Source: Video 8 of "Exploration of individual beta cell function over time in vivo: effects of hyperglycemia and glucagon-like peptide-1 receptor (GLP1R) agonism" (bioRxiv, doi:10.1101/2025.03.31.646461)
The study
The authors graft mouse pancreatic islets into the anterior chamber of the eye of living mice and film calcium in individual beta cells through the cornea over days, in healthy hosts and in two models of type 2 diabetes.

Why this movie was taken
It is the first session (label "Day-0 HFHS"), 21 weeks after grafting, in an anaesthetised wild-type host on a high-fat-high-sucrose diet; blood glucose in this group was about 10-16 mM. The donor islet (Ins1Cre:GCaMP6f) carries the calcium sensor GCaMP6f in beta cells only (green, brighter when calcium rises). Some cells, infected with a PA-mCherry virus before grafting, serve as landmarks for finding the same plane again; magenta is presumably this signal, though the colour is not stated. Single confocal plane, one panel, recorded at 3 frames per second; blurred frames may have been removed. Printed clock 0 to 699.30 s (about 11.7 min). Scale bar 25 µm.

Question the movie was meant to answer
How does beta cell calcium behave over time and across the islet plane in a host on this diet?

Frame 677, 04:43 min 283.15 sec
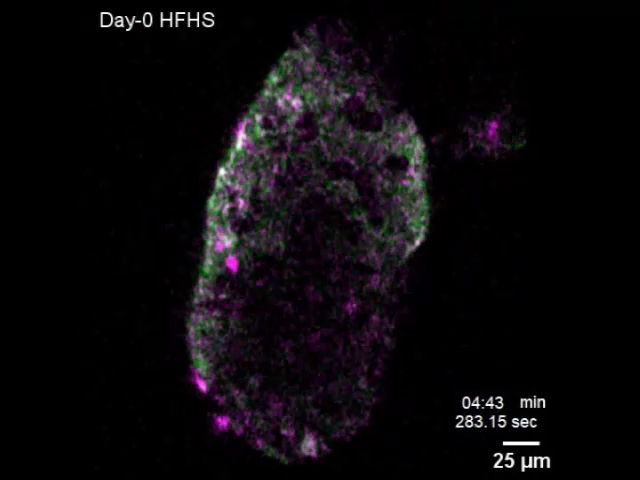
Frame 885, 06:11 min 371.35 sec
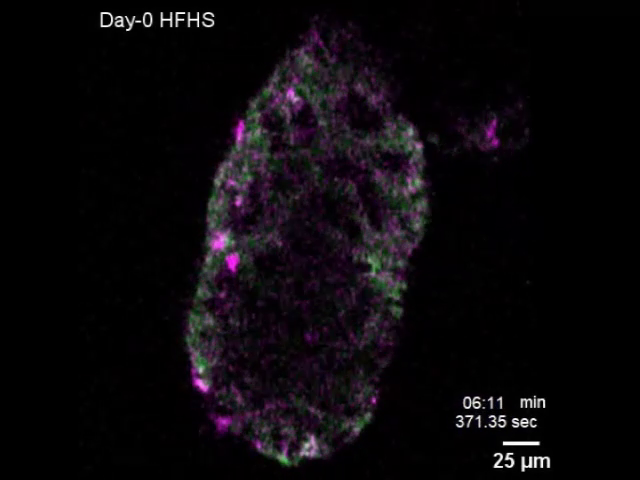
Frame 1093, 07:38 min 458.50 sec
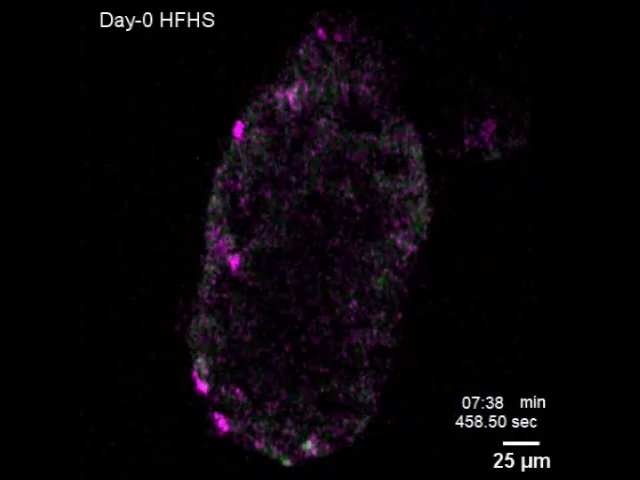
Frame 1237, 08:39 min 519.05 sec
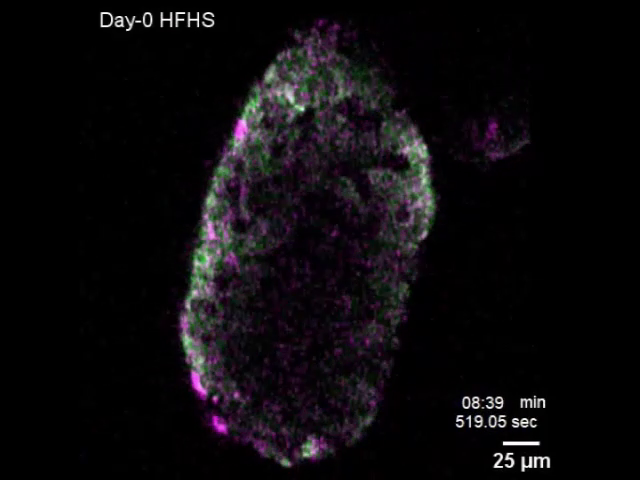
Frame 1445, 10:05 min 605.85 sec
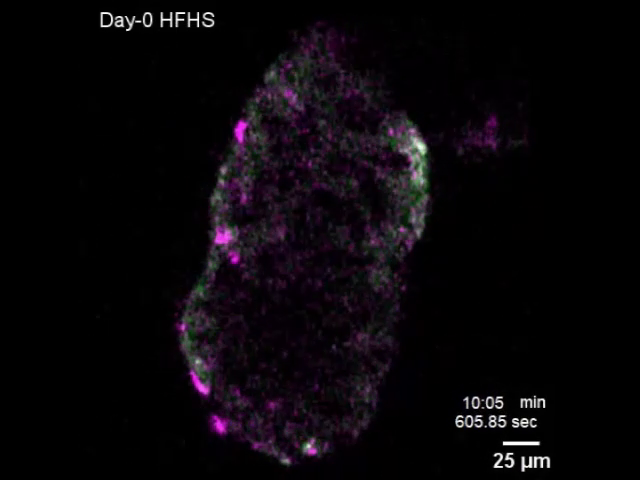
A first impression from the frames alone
Waves may cross from right to left more slowly than from left to right. By the timings in the notes, fronts starting at or passing the right shoulder reach the left flank after about 3-8 s (243, 402, 468, 587, 605 and 629 s). Waves starting on the left reach the shoulder after about 1-3 s (266, 493, 514, 532 and 551 s). One right-to-left front pauses for about 4 s near the upper pole at 631-635 s. Direction-dependent delay is known in excitable tissue where a small group of cells must excite a larger one (established knowledge). The upper pole, with its wide gap, could be such a junction (inference). Alternatively, 'left' waves start from an out-of-plane source nearer both flanks. The notes do not compare the directions.

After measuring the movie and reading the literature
Right-started islet waves cross slower, that day only
In one session of one grafted islet, 7 clear calcium waves starting on the right took about 3-7 s to reach the left side and 8 starting on the left took about 1-3 s to reach the right, but the difference was not kept a week later and a junction that is slow in one direction is not shown.

Two tests that would settle the cause, fast volume imaging of this session and connexin staining at the pole, cannot be run here. What follows is one islet.

The first reader compared two kinds of calcium wave in an islet grafted into the eye of a mouse on a rich diet: those that begin on the right shoulder and those that begin on the left flank. I read the clock in every kept frame and timed the half-rise in fixed rim regions.

The difference is there on day 0. In 7 of 7 clear right-started waves the left flank followed after 2.9-6.7 s; in 8 of 8 left-started waves the shoulder followed after 0.9-3.0 s, at every rise threshold tried. It is not perfect. Two further right-started or two-origin waves crossed in 1.6 and 0.7 s, so with all paired waves the ranges overlap. The stretch from 300 to 360 s could not be paired. Recovery time of the receiving side does not account for it.

The extra time lies between shoulder and pole, while pole to left flank takes about 1 s both ways, and the stall at 630-635 s is real. This favours a slow place near the pole.

That it is slow in one direction is not shown. First, a left-started wave running the same route backwards should light the gap before the shoulder. In 5 of 8 the gap lights after it; in 2-3 it lights before, and in 7 of 8 the pole does precede the shoulder, which speaks against my reading. So some of these waves may reach the shoulder through tissue outside the plane (inference), and some may not. Second, in the same islet seven days later left-to-right lags have a median of 3.4 s and right-to-left lags 2.3 s. There, 12 of 23 left-to-right waves follow the in-plane order, and the 23 take a median of 3.7 s, as the slow waves of day 0 do. The two sides then keep different periods and beats go unfollowed. A growing delay before skipped beats was no stronger than in shuffled data. Day 1 shows no clear waves.

The paper reports incomplete and abortive waves in this islet; the passages, main figures and supplementary plots I looked at show no crossing time by direction. The nearest known work reports rotating wave axes in isolated islets (PMC11820133). What remains new is an unequal lag in one session, probably ordinary in cause.

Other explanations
1. Delay at the upper pole that depends on direction (small source exciting a larger mass), about 18%. For: the extra time lies between shoulder and pole, P-L conduction is equal both ways, a wave stalls at 630-635 s, and the pole rises before the shoulder in 7 of 8 left-to-right waves. Against: gap after shoulder in 5 of 8 left-to-right waves; 2 of 9 right-to-left waves cross in 0.7-1.6 s; long left-to-right lags on day 7.

2. Two weakly coupled regions with their own rhythms, the lag being a phase offset, about 22% as the main cause. For: different periods and unfollowed beats on day 7. Against: on day 0 right-to-left fronts are spatially continuous; the day-7 link between short recovery and long lag (rho -0.58 to -0.64) is within the shuffled range (-0.78 to 0.12), so it is no evidence.

3. Artefact (dropped frames, movement, thresholds), about 5%. Clock read for every kept frame, four thresholds agree, left and right share scan lines; region timing error 0.07-0.22 s from tile bootstrap.

4. Recovery time of the receiving side: not supported on day 0. About 5% left for causes not considered.

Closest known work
Nearest: PMC11820133 (opened at passages; Jin et al., eLife 2025). Same: in isolated islets imaged in 3D, wave origins lie at the edge and the wave axis rotates (57% of 25 islets), so both directions in one islet are expected. Differs: no crossing time compared by direction. What is left as new is only the unequal lag in one session, cause untested.
PMC11177084 (opened at passages): eye-grafted islets in diet-induced obesity, waves covering less of the section; wave speed measured in vitro; no direction comparison.
PMC3855743 (opened at passages): slice islets, wave paths often not linear, median depolarisation speed 69 µm/s; no direction-dependent delay in the passages read.
PMC6624746 (opened at passages): heterogeneous excitability and coupling shape wave size; no directional delay in the passages read.
Not opened, search listings only: PMC5743929, PMC8118513 (islet) and PMC3904970, PMC5874259 (cardiac source-sink mismatch).

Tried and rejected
Recovery interval as covariate on day 0: no effect. Growing delay before each skipped beat on day 7: within the shuffled null. My first claim that left-to-right waves never run in order through the gap: narrowed to 5 of 8 after splitting the gap and bootstrapping. First day-7 mask missed the shoulder, replaced by fixed regions, with frame times interpolated from ten printed clock readings. Chow events from frame 835 are plateau noise and were not used. Day 1 has no clear waves; its left and right traces are anticorrelated (-0.71), perhaps from movement.

